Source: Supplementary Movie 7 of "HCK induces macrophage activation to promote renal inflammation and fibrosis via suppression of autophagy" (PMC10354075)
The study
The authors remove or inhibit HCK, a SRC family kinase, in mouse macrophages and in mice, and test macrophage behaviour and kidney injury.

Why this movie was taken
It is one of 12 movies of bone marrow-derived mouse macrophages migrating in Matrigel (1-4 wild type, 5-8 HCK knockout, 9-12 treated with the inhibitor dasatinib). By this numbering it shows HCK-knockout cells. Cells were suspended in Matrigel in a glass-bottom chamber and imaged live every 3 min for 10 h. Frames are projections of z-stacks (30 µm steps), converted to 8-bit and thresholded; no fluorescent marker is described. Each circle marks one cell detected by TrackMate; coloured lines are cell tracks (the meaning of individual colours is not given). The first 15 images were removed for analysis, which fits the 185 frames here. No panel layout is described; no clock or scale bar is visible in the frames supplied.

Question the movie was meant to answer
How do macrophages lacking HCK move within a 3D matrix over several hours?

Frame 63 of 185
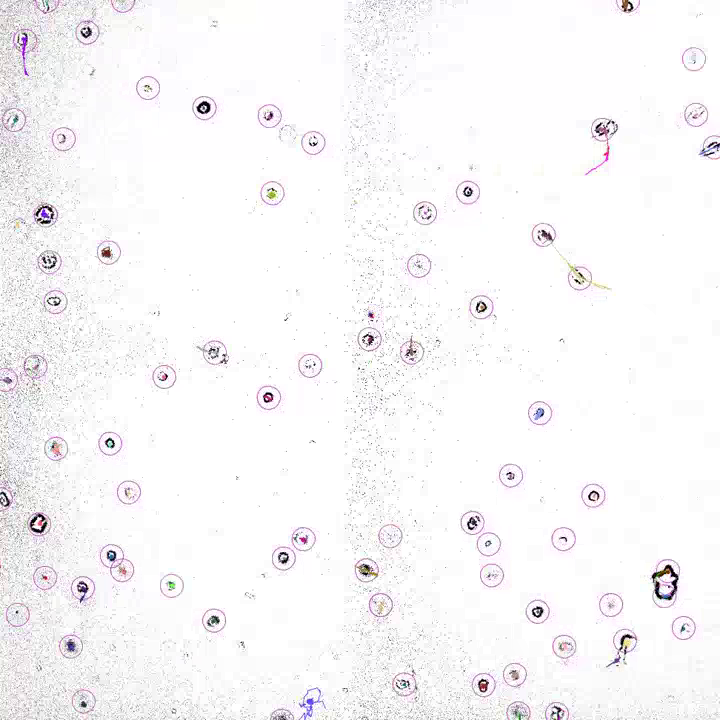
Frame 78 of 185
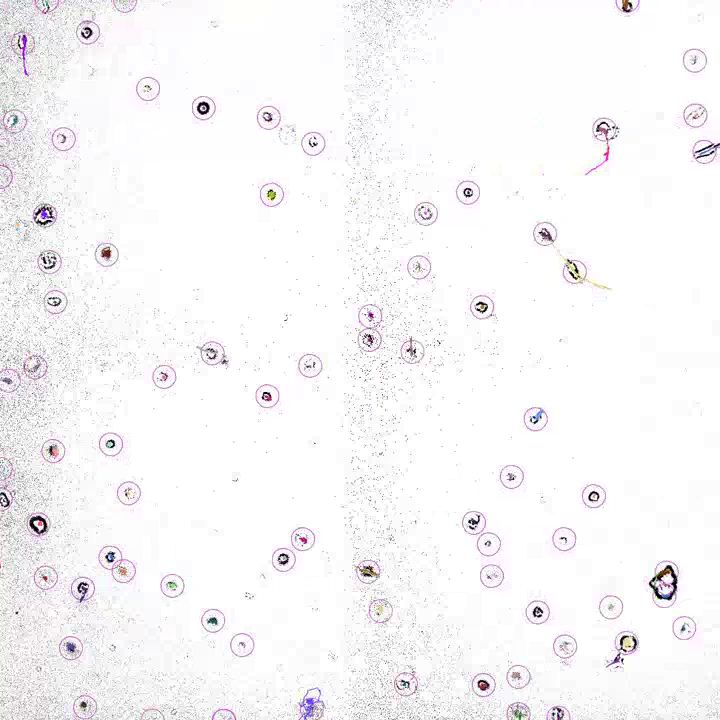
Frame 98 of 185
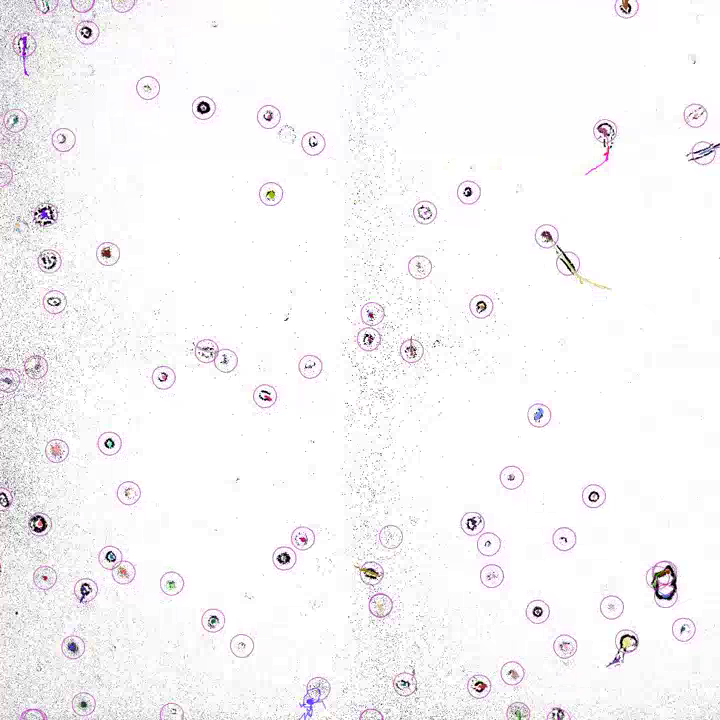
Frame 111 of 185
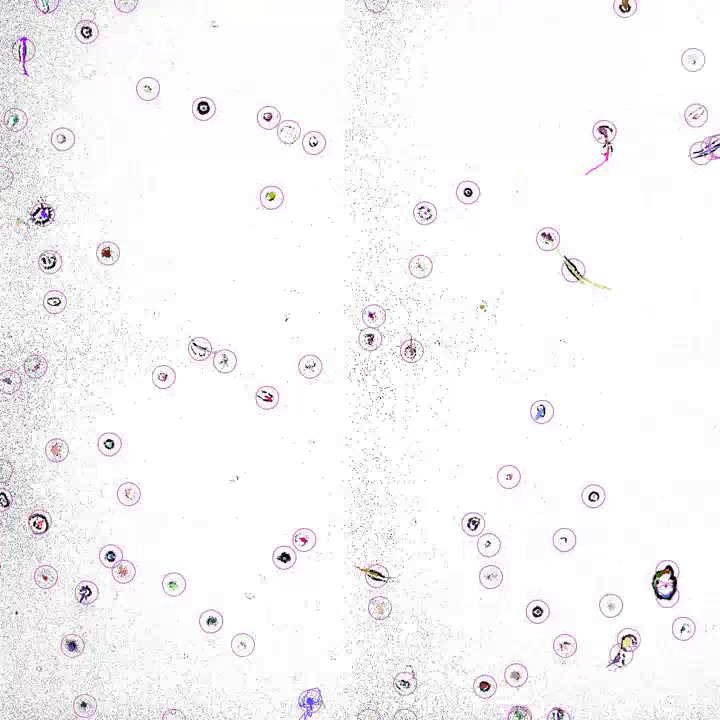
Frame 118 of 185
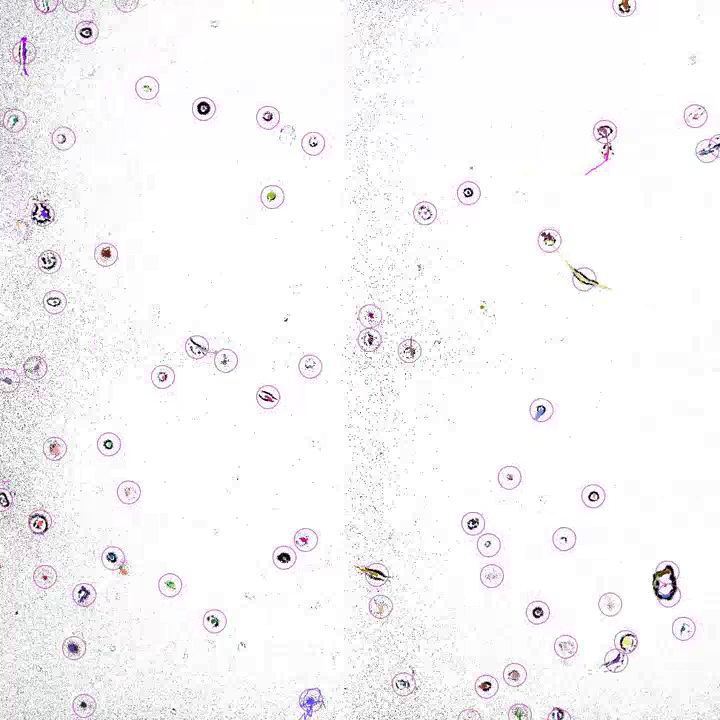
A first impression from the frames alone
The leading cell's speed follows whether the matrix has been crossed before. Frames show: the cell advances slowly toward the neighbour (63-98), backs over that stretch faster (about 106-121), slows after passing roughly its starting position (128-153), then returns over used ground at its fastest (158-174). This gives two first passages and two return passages in one cell. Established knowledge: cells in dense matrix can widen or degrade tracks, and later passage through them is easier. Inference: path opening may limit speed more than the contractile machinery does. Stronger polarity after each reversal, or a fixed gap in the gel, are alternatives.

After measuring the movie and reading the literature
A shuttling macrophage speeds up on each pass
One macrophage lacking HCK crept into gel slowly, came back over the same stretch about three times faster and then returned faster still, but its speed did not change where new ground began, so whether a loosened path is the reason is untested.

The cause is untested: these thresholded projections do not show the gel, there is no protease block, and no wild-type shuttler was counted. What follows is a record of movement.

A macrophage without HCK sits still and round for nearly three hours, then stretches into a spindle and creeps toward a compact neighbour. It stops short, backs up past its starting place, branches, and finally runs to the neighbour. The first reader saw that each return is faster than the first trip. That is correct for this one cell. The outward creep is 0.59 px/frame, the backward run over the same stretch 1.94, and the last return 3.2 to 3.7. At one matched stretch the three passages take 20, 6 and 2 frames. Two position measures agree, and the field does not drift.

The proposed reason is that speed follows whether matrix was opened before. This cell supports it weakly, because speed does not change where used ground ends. Backing past its start, it keeps 1.81 px/frame for another eight frames while its front goes about 20 px beyond its original outline. It slows as its body becomes three-pronged. On the last run it passes its previous inner limit at 3.32 px/frame, although a thin protrusion had already reached much of that gap. Speed also rises between the second and third passages, over ground used both times. Shape, polarity and a general speeding up with time explain this cell at least as well.

Other cells are divided. Six hand-checked shuttlers, all HCK-knockout by movie number, each reach top speed on used ground, by 1.35 to 1.88 times; simulated cells that ignore ground history rarely do so. Medians clearly agree in only three of six, and after the first reversal in two of five. A looser earlier classifier agreed in four of eight tracks. Six of seven crossings into new ground slow down, but simulated runs usually slow there too. The cells and the stricter classifier were chosen after inspection. One-way movers reached about 1.2 px/frame on ground new to them, but one of these followed another cell, so they are poor controls.

The source paper's Fig. 3F and Methods give only pooled velocity. The nearest work opened shows epithelial cells shuttling within ground they have conditioned and moving faster on conditioned surfaces (PMC8257581). What is left as new is a per-pass speed record in a 3D gel. A decisive test would image labelled matrix and compare first and repeat passages in all twelve movies, matched for shape and time since spreading.

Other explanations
1. Path opened or conditioned by the cell (about 25%). For: matched-position speed-up; pooled peak ratio 1.58 in 6 cells, P 0.000-0.004 against simulated ground-blind motion, median ratio 1.58, P 0.000-0.044; after the first reversal peak speed is still higher on used ground in 5 of 5 testable cells; 6 of 7 crossings into new ground slow. Against: medians clearly agree in 3 of 6 cells, and one is reversed (0.83, Movie 5); after the first reversal in 2 of 5, with two reversed (one on 3 new-ground windows); the looser classifier agrees in 4 of 8 tracks, and one shuttling track in the main movie (216,353), slower on repeats (0.61 v 0.69), was not in the six. In the discovery cell the crossings are 2.2 to 1.7 and 2.28 to 3.05. Ground-blind runs also slow at crossings (0.52-0.68 of them; P for 6 of 7 is 0.08-0.29; median test P 0.013-0.15). Matrix is not imaged.
2. Pre-existing gap, gel interface or attraction by the neighbour (about 12%). For: constrained path ending at the neighbour, no slowing there. Against: does not explain why the same stretch was slow first.
3. Projection artefact or recoil of a stretched body (about 8%). Against: ring and body agree, no drift, and 57 px of travel exceeds the roughly 30 px body. Vertical movement cannot be seen.

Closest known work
PMC8257581 (d'Alessandro 2021; passages read): cells on patterned protein lines shuttle inside ground they have visited, reverse at its edge, and move faster on surfaces conditioned by other cells. Same: shuttling, growing range, faster on conditioned ground. Differs: 2D/1D, MDCK, Caco2 and RPE1 rather than macrophages, no 3D gel, and no significant speed change inside visited ground. Left as new: only the per-pass speed record of one macrophage in 3D gel and an exploratory six-cell peak-speed trend.
PMC10729874 (abstract only): cancer cells primed by confinement in collagen microtracks move faster later; the history is in the cell.
PMC6627020 (abstract only): speed bursts in 3D pores from nuclear deformation and recoil.
Not opened: Blood 2010 Hck study (PMID 19897576), known only through the peer review file.

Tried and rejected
Drift and repeated frames: excluded. First ring tracking lost the cell when its ring was obscured; redone with the body centroid. Automatic search gave many identity swaps, so only hand-checked cells were used for the six. The looser new/used classifier gave no consistent effect (4 of 8); the stricter one was chosen afterwards, so its P values are exploratory, and the six include the discovery cell. One-way controls are weak: of the tracks in a check two pairs were the same cell, some were lost, and the main-movie track at (600,130) runs where a second cell had already been, so I withdraw it as an example of untouched ground. The upper-left main-movie cell lies in noisy background under its own track line, so its values are less certain.

